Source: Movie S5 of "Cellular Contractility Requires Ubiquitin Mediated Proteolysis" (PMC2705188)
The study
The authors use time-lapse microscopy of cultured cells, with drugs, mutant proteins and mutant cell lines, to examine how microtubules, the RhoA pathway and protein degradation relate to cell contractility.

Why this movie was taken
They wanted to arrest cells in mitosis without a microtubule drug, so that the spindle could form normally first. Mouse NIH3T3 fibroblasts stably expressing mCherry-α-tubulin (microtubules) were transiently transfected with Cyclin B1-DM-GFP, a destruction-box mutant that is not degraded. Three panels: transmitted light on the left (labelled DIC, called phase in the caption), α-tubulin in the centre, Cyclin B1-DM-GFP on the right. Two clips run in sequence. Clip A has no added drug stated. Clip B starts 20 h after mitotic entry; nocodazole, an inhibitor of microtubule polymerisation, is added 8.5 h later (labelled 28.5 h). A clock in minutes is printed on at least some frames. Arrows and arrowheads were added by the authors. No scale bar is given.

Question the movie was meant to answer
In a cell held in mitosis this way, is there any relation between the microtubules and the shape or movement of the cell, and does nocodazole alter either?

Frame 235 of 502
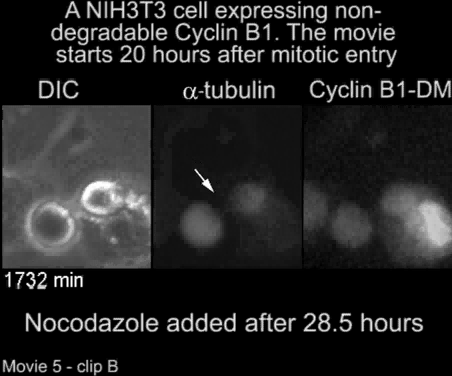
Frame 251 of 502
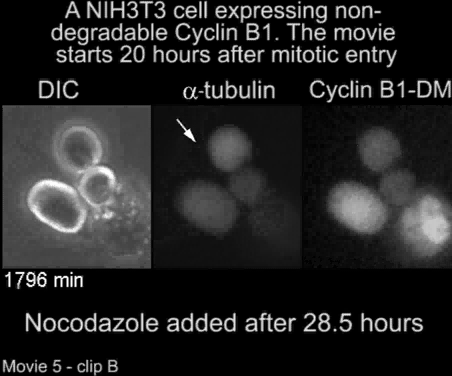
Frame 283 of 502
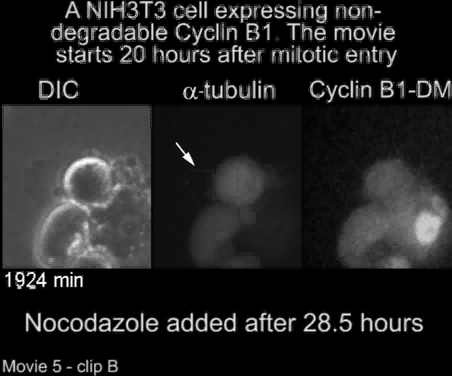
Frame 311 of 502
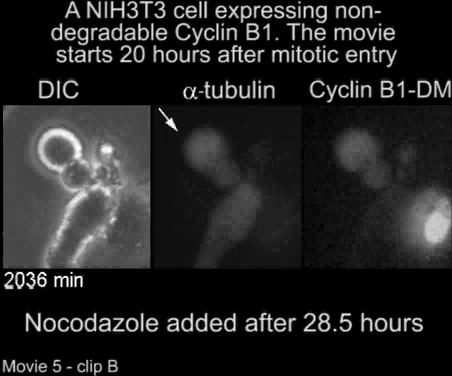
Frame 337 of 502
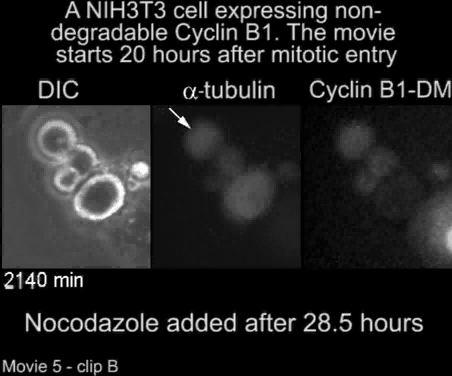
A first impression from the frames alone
A destruction-box-mutant cyclin B1 is mostly lost in one step while the cell stays rounded and contractile. Seen: this cell starts with a brighter Cyclin B1-DM-GFP signal than the arrested cell (1796 min). By 2036-2140 min it is near background but keeps its tubulin, while the arrested cell beside it keeps both signals. The notes put the ratio loss at about tenfold, steepest around 1992-2024 min. Known: the mutation should block the main APC/C route. Inference: destruction-box-independent proteolysis, or cleavage of the GFP fusion, acts in one cell and not its neighbour. Furrowing and blebbing continue for hours afterwards, so contraction does not need abundant mutant cyclin.

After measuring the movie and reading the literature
"Non-degradable" cyclin B1 signal vanishes in one cell
In one of the two dividing cells filmed with a supposedly indestructible cyclin B1 and no microtubules, the cyclin's fluorescence fades slowly and then disappears within about 40 minutes, and the cell later spreads as if it had left division, while its neighbour keeps the signal.

No DNA marker, Cdk1 sensor, blot or inhibitor accompanies this movie, so mechanism and mitotic exit cannot be proved. What can be checked is whether the signal is really lost. It is, in 1 of 2 mitotic cyclin-expressing cells in nocodazole.

Clip B follows an arrested cell, A. A second transfected cell, B, crawls in, rounds up and enters mitosis without microtubules at about 1790 min, brighter in Cyclin B1-DM-GFP than A. After removing a flat neighbour's glare, B's cyclin/tubulin ratio falls from 2.35 to 1.30 over 196 min, then to about 0.12 by 2044 min; half-times are about 260-290 and 12-16 min. A's ratio stays at 0.9-1.15, so bleaching, focus or scaling cannot give the fast loss. The slow phase is less certain: whole-cell values fall less than central ones, and the clip A cell also dims about 21% in 280 min. Cells overlap at 2004-2016 min, but B's outline is traceable either side, and its integrated tubulin is 99,000-105,000 before and 101,000-107,000 after. It is very probably the same cell and did not leak tubulin.

Why? B later lies flat, with ring-like tubulin in some images, so mitotic slippage with proteolysis is the simplest reading, at about 0.6. Against it, numerical tubulin profiles show a central dip at only a few times (2460, 2548, 2772 min) and none at 2140, 2428, 2588, 2668 or 2708. Exit is therefore dated only to hours after the loss, and loss within mitosis remains possible. If B had exited, its later contractions say little about whether mitotic contraction needs cyclin; the paper already reports contractions in detached cells at any cycle stage.

The paper calls this fusion not degraded and says cells do not slip for 48 h. Figure 3, the only figure of this experiment, shows clip A without GFP, and cell B is not mentioned. Later work supplies ordinary routes: late-mitotic APC/C partly degrades R42A but not L45A mutants, and CRL2-ZYG11 degrades cyclin B1 in nocodazole. Since the mutated residues are not given, I cannot choose. Cleavage of the GFP alone would need leakage as well.

Seen: cell-specific GFP loss, tubulin kept, later spreading. Untested: enzyme, whether full-length cyclin is lost, and why A resists. It is one cell: a new case of a known kind and a caution about "non-degradable" cyclin, not a general rule.

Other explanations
1. GFP loss while still mitotic, exit hours later (first reader's version): for, clear exit signs come hours after the loss and profiles at 2140-2428 show no hole. Against, the fast switch is what commitment to exit would give; weak. About 0.2.
2. Cell swap in the 2004-2016 min pile-up: for, lobes overlap. Against, GFP is already falling in visible B at 1996-2000 and integrated tubulin matches. About 0.06.
3. Leakage or dying cell: for, blebbing. Against, tubulin kept, hours of contraction and spreading. A GFP-bearing cleavage fragment could leak selectively. Together with caspase or other cleavage, about 0.1.
4. Bleaching, focus, display scaling: against, A's ratio is flat and the flat cell stays bright in the same frames. May contribute to the slow phase; cannot give the fast one. About 0.02 for the whole loss.
5. Glare mistaken for B's early signal: subtracted glare 19-21 v raw 132-170. Rejected.

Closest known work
Nearest opened: PMC4197439 (passages). HeLa; R42A only partly stabilises cyclin B1 in anaphase; L45A and R42A/L45A are stable unless R42A/L45A is recruited by Cks1. Same: some D-box mutants are degraded late in mitosis. Differs: normal anaphase rather than nocodazole.
PMC5383364 (opened): CRL2-ZYG11A/B degrades cyclin B1 through a region different from APC/C and promotes slippage in nocodazole. Differs: loss called slow; no D-box-mutant live trace in this commentary. Its primary paper PMC5084644 could not be opened, so a D-box-mutant test there cannot be excluded.
PMC3772928 (passages): slow cyclin B degradation in a mitotic block leads to slippage; no D-box-mutant loss in passages read.
PMC4240608 (passages): R42A-GFP in HeLa, poor arrest, a likely minor degradation product; no single-cell loss in passages read.
PMC4400591: search abstract only.
Left as new: one cell's slow-then-fast loss of a D-box-mutant fusion in nocodazole, beside one that keeps it.

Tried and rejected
Cell swap (outlines, integrated tubulin), bleaching and scaling (cell A and flat cell as in-frame controls), and glare (distance-matched background) were tested and do not explain the fast loss. Frozen compression blocks affect only its exact onset. A single-step description was rejected for slow-then-fast, but the slow phase is less secure than the fast. Radial profiles as proof of nuclear re-formation were mostly negative or inconclusive; my earlier wording "nucleus by 2628 min" was too strong and is withdrawn.

